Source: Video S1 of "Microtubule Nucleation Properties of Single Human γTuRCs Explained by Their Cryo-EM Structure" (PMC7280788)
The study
The authors purify the human γ-tubulin ring complex (γTuRC), a microtubule nucleator, from a HeLa Kyoto line expressing GCP2 tagged with mBFP and a biotin acceptor peptide. They attach it to glass, watch individual microtubules by TIRF microscopy in real time, and study the structure of the complex by cryo-EM and crosslinking mass spectrometry.

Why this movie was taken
It is part of the basic description of the nucleation assay. No cells are filmed. Biotinylated γTuRC (373 pM used for immobilization) is held by NeutrAvidin on biotin-PEG glass, and 15 µM pig brain tubulin, a fraction of it labelled with CF640R, is added at 33°C. The grey-white signal is CF640R-tubulin; the γTuRC itself is not shown. Two panels, side by side, each follow one microtubule; a purple arrow in each marks one of its ends. One frame every 5 s; the printed clock runs from 00:00 to 10:00 (min:s). Time zero is 2 min after the sample was placed at 33°C. Scale bar 5 µm.

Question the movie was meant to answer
How does each of the two ends of a microtubule formed on a γTuRC surface behave over time?

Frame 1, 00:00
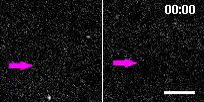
Each γTuRC is a cone-shaped ring of γ-tubulins held by GCP proteins, and it acts as a template on which αβ-tubulin dimers can start a 13-protofilament microtubule. Starting a microtubule from free tubulin is slow because small oligomers fall apart before they make a stable lattice; the template lowers that barrier. From other work, γTuRC binds the minus end, where α-tubulin is exposed, and leaves the plus end free to add GTP-tubulin. Here the complex is tethered to the glass through biotinylated GCP2, so a microtubule it nucleates should have one end held in place. The experiment asks whether that end really stays fixed and inactive while the other grows, and whether the free end switches to shrinkage.

At present, after two minutes at 33°C, neither arrowed site carries a visible microtubule: the CF640R-tubulin gives only speckle, as expected for mostly soluble dimers with no lattice concentrating them at the surface. Any γTuRC there is unseen and has not yet produced a resolvable polymer. Two compact spots in the first panel, away from its arrow, could be very short microtubules or adsorbed tubulin aggregates; one frame cannot tell. The lag probably reflects nucleation remaining a rare, chance event even on a template.

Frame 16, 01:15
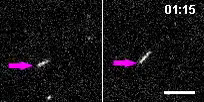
Both arrowed sites have now nucleated a microtubule, and each grows from one end only. A faint spot of CF640R-tubulin appears at the second site by 00:15-00:20 and at the first by about 00:25, probably a lattice just long enough to see, and lengthens into a rod. By 01:15 the rods are about 1.8 and 2.3 µm long, the longer one in the second panel. That is about 1.6 and 2.2 µm per minute, or some 43 and 60 dimers per second, without visible shrinkage at this sampling.

The arrowed end stays put in both panels while the far end advances. This fits a minus end capped and tethered by γTuRC, with GTP-tubulin adding at the free plus end, though polarity is inferred because γTuRC is unseen. While short, both microtubules swing by some 15-20° about the arrowed end, as expected of a filament pivoting on a single, flexible attachment.

The lower compact spot in the first panel has not elongated, so it is more likely adsorbed tubulin than a growing microtubule.

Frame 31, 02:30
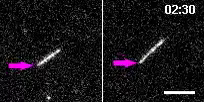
Both microtubules keep elongating from their free end at a nearly steady rate, with no visible catastrophe. In 75 s the first grows from about 1.8 to 4.4 µm and the second from about 2.3 to 5.3 µm, roughly 2.1 and 2.4 µm per minute, or 57-65 dimers per second. GTP-tubulin is probably arriving fast enough to keep a stabilising GTP cap ahead of hydrolysis.

The arrowed ends neither advance nor retreat within about 0.2 µm. In other assays microtubules that form without γTuRC grow from both ends, whereas γTuRC-nucleated ones add tubulin only at the plus end (PMC7338055), so a bare minus end might by now have added a detectable stub. Its absence strengthens the case for a γTuRC cap, though a minus end growing very slowly could escape detection.

Both filaments swing back and forth by several degrees about the arrowed end while staying nearly straight, so stiff lattices appear to be anchored only there, through a flexible tether, with thermal motion moving the rest.

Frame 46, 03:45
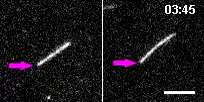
Both microtubules continue to grow from the free end, but tubulin is now added more slowly. The first lengthens from about 4.4 to 6.4 µm and the second from about 5.3 to 7.2 µm, roughly 1.6 and 1.45 µm per minute, or about 40 dimers per second each. Plus-end growth naturally fluctuates, so the slowing may not be sustained. Neither filament shows a catastrophe.

The arrowed ends still show no growth or loss, as expected if γTuRC keeps the minus ends capped.

The pivoting about those ends is dying down: from about 03:00 the first 2 µm of each filament holds its direction to within 1-2°. A longer lattice meets more drag, and it has probably settled against the glass. The second microtubule now bows to one side, varying from frame to frame, without breaking.

Another microtubule enters at the edge of the second panel from about 03:00. Its tip swings through a wide angle before steadying by 03:45, so it too probably pivots on an attachment outside the view.

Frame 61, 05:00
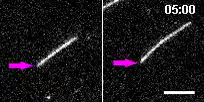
Both microtubules keep adding tubulin at the free end, but at rates that now differ more than twofold. The first grows from about 6.4 to 7.6 µm, or 1.1 µm per minute (roughly 30 dimers per second). The second goes from about 7.2 to 10.5 µm, or nearly 2.6 µm per minute (about 70 per second), so its earlier slowing was not sustained. If conditions are similar at both sites, the difference probably reflects variation in plus-end tip structure rather than tubulin depletion. Neither shows a catastrophe, so a protective GTP cap has presumably persisted.

The arrowed ends remain inactive after more than four minutes of growth at the opposite ends, further supporting a stable γTuRC cap.

The second microtubule keeps bowing to the same side, and the bow deepens as it lengthens. Random thermal bending should reverse direction, so built-in curvature, flow or distal surface contact now looks more likely. The neighbouring microtubule has stopped swinging, and its tip grows out of view by about 04:30.

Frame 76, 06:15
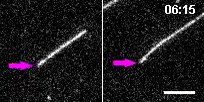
Both microtubules keep adding tubulin at the free end, and the gap in rate narrows. The first grows from about 7.6 to 9.6 µm, or 1.5 µm per minute (40 dimers per second), faster than before. The second grows at about 2.4 µm per minute (65 per second) until its tip leaves the view just before 06:00 at about 12.5 µm, so a catastrophe there could now go unseen for a while. The first filament's recovery argues against a fixed property such as protofilament number and for fluctuation at the tip.

From about 05:30 the second filament's newest lattice, beyond about 11 µm, is a third to a half dimmer than the rest, and it remains so after the tip has grown past. A tapered tip should fill in, so this stretch more likely holds fewer labelled dimers or lies slightly higher in the TIRF field.

The arrowed ends still show no growth or loss, consistent with γTuRC caps.

The second filament stays bowed a few micrometres from its base, while its distal part runs roughly parallel to its neighbour. That shared direction favours flow, though built-in curvature or surface contact remains possible.

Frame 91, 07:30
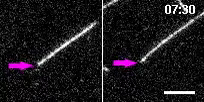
The first microtubule keeps adding tubulin at its free end, but unevenly. It advances from about 9.6 to 11.6 µm, averaging 1.6 µm per minute (some 43 dimers per second), much as before. Within that, the tip nearly stalls at 07:00-07:15 and then gains about half a micrometre in 15 s. From 07:10 to 07:30 its end also fades out gradually rather than stopping sharply, perhaps because some protofilaments run ahead of others, or from slight lift in the TIRF field. In other work, exposed GDP-tubulin is proposed to poison an end briefly and so make growth uneven (PMC9064298).

The second microtubule still spans from its arrow to the panel edge, so any catastrophe beyond view has not yet brought its tip back. Both arrowed ends remain fixed, consistent with γTuRC caps.

Two other filament segments lengthen into the second panel, near the clock and at the opposite edge, both angled across the arrowed microtubule. They are probably growing microtubules, and their direction weakens my flow explanation for its bow, which has partly relaxed.

The first panel's non-growing spot vanishes between 06:35 and 06:40 without fading first, so adsorbed tubulin probably detached rather than bleached.

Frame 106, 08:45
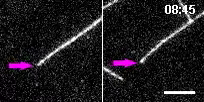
The first microtubule keeps adding tubulin at its free end, now in a spurt: its tip crosses the remaining 1.2 µm to the panel edge by about 07:55, at nearly 3 µm per minute. The tip's fading has gone by 07:35, so the end has either filled in missing protofilaments or settled closer to the glass.

Both free ends are now out of view. Each filament still spans to the edge, so no shrinkage has reached the visible part, though a rescued catastrophe farther out would be missed. Both arrowed ends remain fixed, consistent with lasting γTuRC caps. A faint spot of tubulin now lies about 0.6 µm beyond the first arrowed end; it is far dimmer than the lattice and out of line with it, so it is probably adsorbed tubulin rather than minus-end growth.

Two other filaments also keep growing. The one entering near the second arrow extends from about 1 to 3.6 µm, roughly 2 µm per minute or 55-60 dimers per second. The one near the clock meets the arrowed microtubule at about 08:30-08:45 without obviously deflecting it; it may cross or stall there.

The first microtubule departs from a straight line by only about 0.1 µm and hardly changes shape, so it is probably held close to the glass along its length.

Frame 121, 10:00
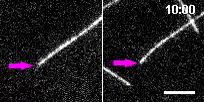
Microtubule growth continues where a tip can still be seen. The filament that met the second arrowed microtubule crosses it rather than stalling. Its tip is hard to resolve within the overlap until about 09:00-09:10, then emerges to about 2 µm beyond by 10:00, roughly 2 µm per minute. A brief pause at contact is possible, but there is no sign of a catastrophe or of the arrowed filament being pushed aside. It probably slips above or below, since the TIRF field is several microtubule diameters deep.

The filament beside the second arrow slows to about 1.2 µm per minute (some 33 dimers per second), more likely ordinary plus-end variation than tubulin depletion, given its neighbour's speed.

Both arrowed ends remain attached, without detectable growth or loss, about 9.5 minutes after nucleation. This supports stable γTuRC capping of inferred minus ends. The opposite ends grew without visible catastrophe until leaving view; their later behaviour is unknown.

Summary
ΓTuRC is a ring of γ-tubulins that templates αβ-tubulin assembly and is known to hold the minus end, leaving the plus end free to add GTP-tubulin. No lattice was visible at either arrowed site at 00:00. A CF640R-tubulin spot appeared at the second site by 00:15-00:20 and at the first by 00:25, and each became a rod of about 2 µm by 01:15, so each site probably nucleated shortly before its spot was resolvable. Each microtubule then elongated only from its far end, mostly at 1.1-2.6 µm per minute (about 30-70 dimers per second). The second microtubule's tip left view just before 06:00 and the first's near 07:55, with no visible catastrophe before then, which suggests that a GTP cap persisted. The arrowed ends stayed in place to 10:00. The filaments swung about them at first, as expected of a single flexible anchor, but from about 03:00 they were nearly still, probably because the longer lattices lay against the glass. Other microtubules entered the second panel from about 03:00; one reached the arrowed filament near 08:35 and had crossed it by about 09:10.

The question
One end remains fixed and inactive while the other grows persistently. The frames from 02:30 to 10:00 show each arrowed end in the same place, without detectable growth or loss, whereas 02:30, 05:00 and 07:30 show the opposite ends advancing or already beyond view. Bright and dim patches near the base also keep their distance from the arrowed end, so no tubulin is being inserted there. The movie answers clearly for these two filaments that growth is one-ended, to within about 0.2 µm at the static end. It answers only partly overall: γTuRC is not shown, so capping and polarity are inferred here, though the paper's companion movies show mBFP-γTuRC at the anchored end and EB3 at the growing end of such filaments. The growing ends leave view, so later catastrophes could be missed, and two selected examples cannot establish how general this is. In other work γTuRC stayed on nucleated microtubules for tens of minutes (PMC9930161).

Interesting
1. Growth rate varies between and within microtubules. From 03:45 to 05:00 the second grew over twice as fast as the first, after equal rates just before; the first later recovered, nearly stalled at 07:00-07:15, then spurted to nearly 3 µm per minute. Tip structure may fluctuate; tubulin depletion is unlikely. I am confident of the difference, not the cause. Tracking many tips with an EB-protein marker and cryo-electron tomography could test this.

2. Two kinds of dimming occur. The first microtubule's tip faded gradually at 07:10-07:30, around a stall and a spurt, then sharpened; tapered protofilaments or tip lift in the TIRF field could explain it. The second microtubule's lattice beyond about 11 µm was dim from 05:30 and stayed dim long after the tip had passed, so it is not a tapered tip; fewer labelled dimers or a fixed lift is more likely. Interference reflection microscopy or varied TIRF depth could distinguish these.

3. The second microtubule bowed to one side; the bow deepened until about 05:30, partly relaxed and then hardly changed to 10:00, whereas purely thermal bending should reverse. A shape held by the surface fits the loss of pivoting, but built-in curvature or local flow could have set it; I have low confidence in any one. Reversing flow, changing surface passivation and analysing the shapes of many filaments would help.

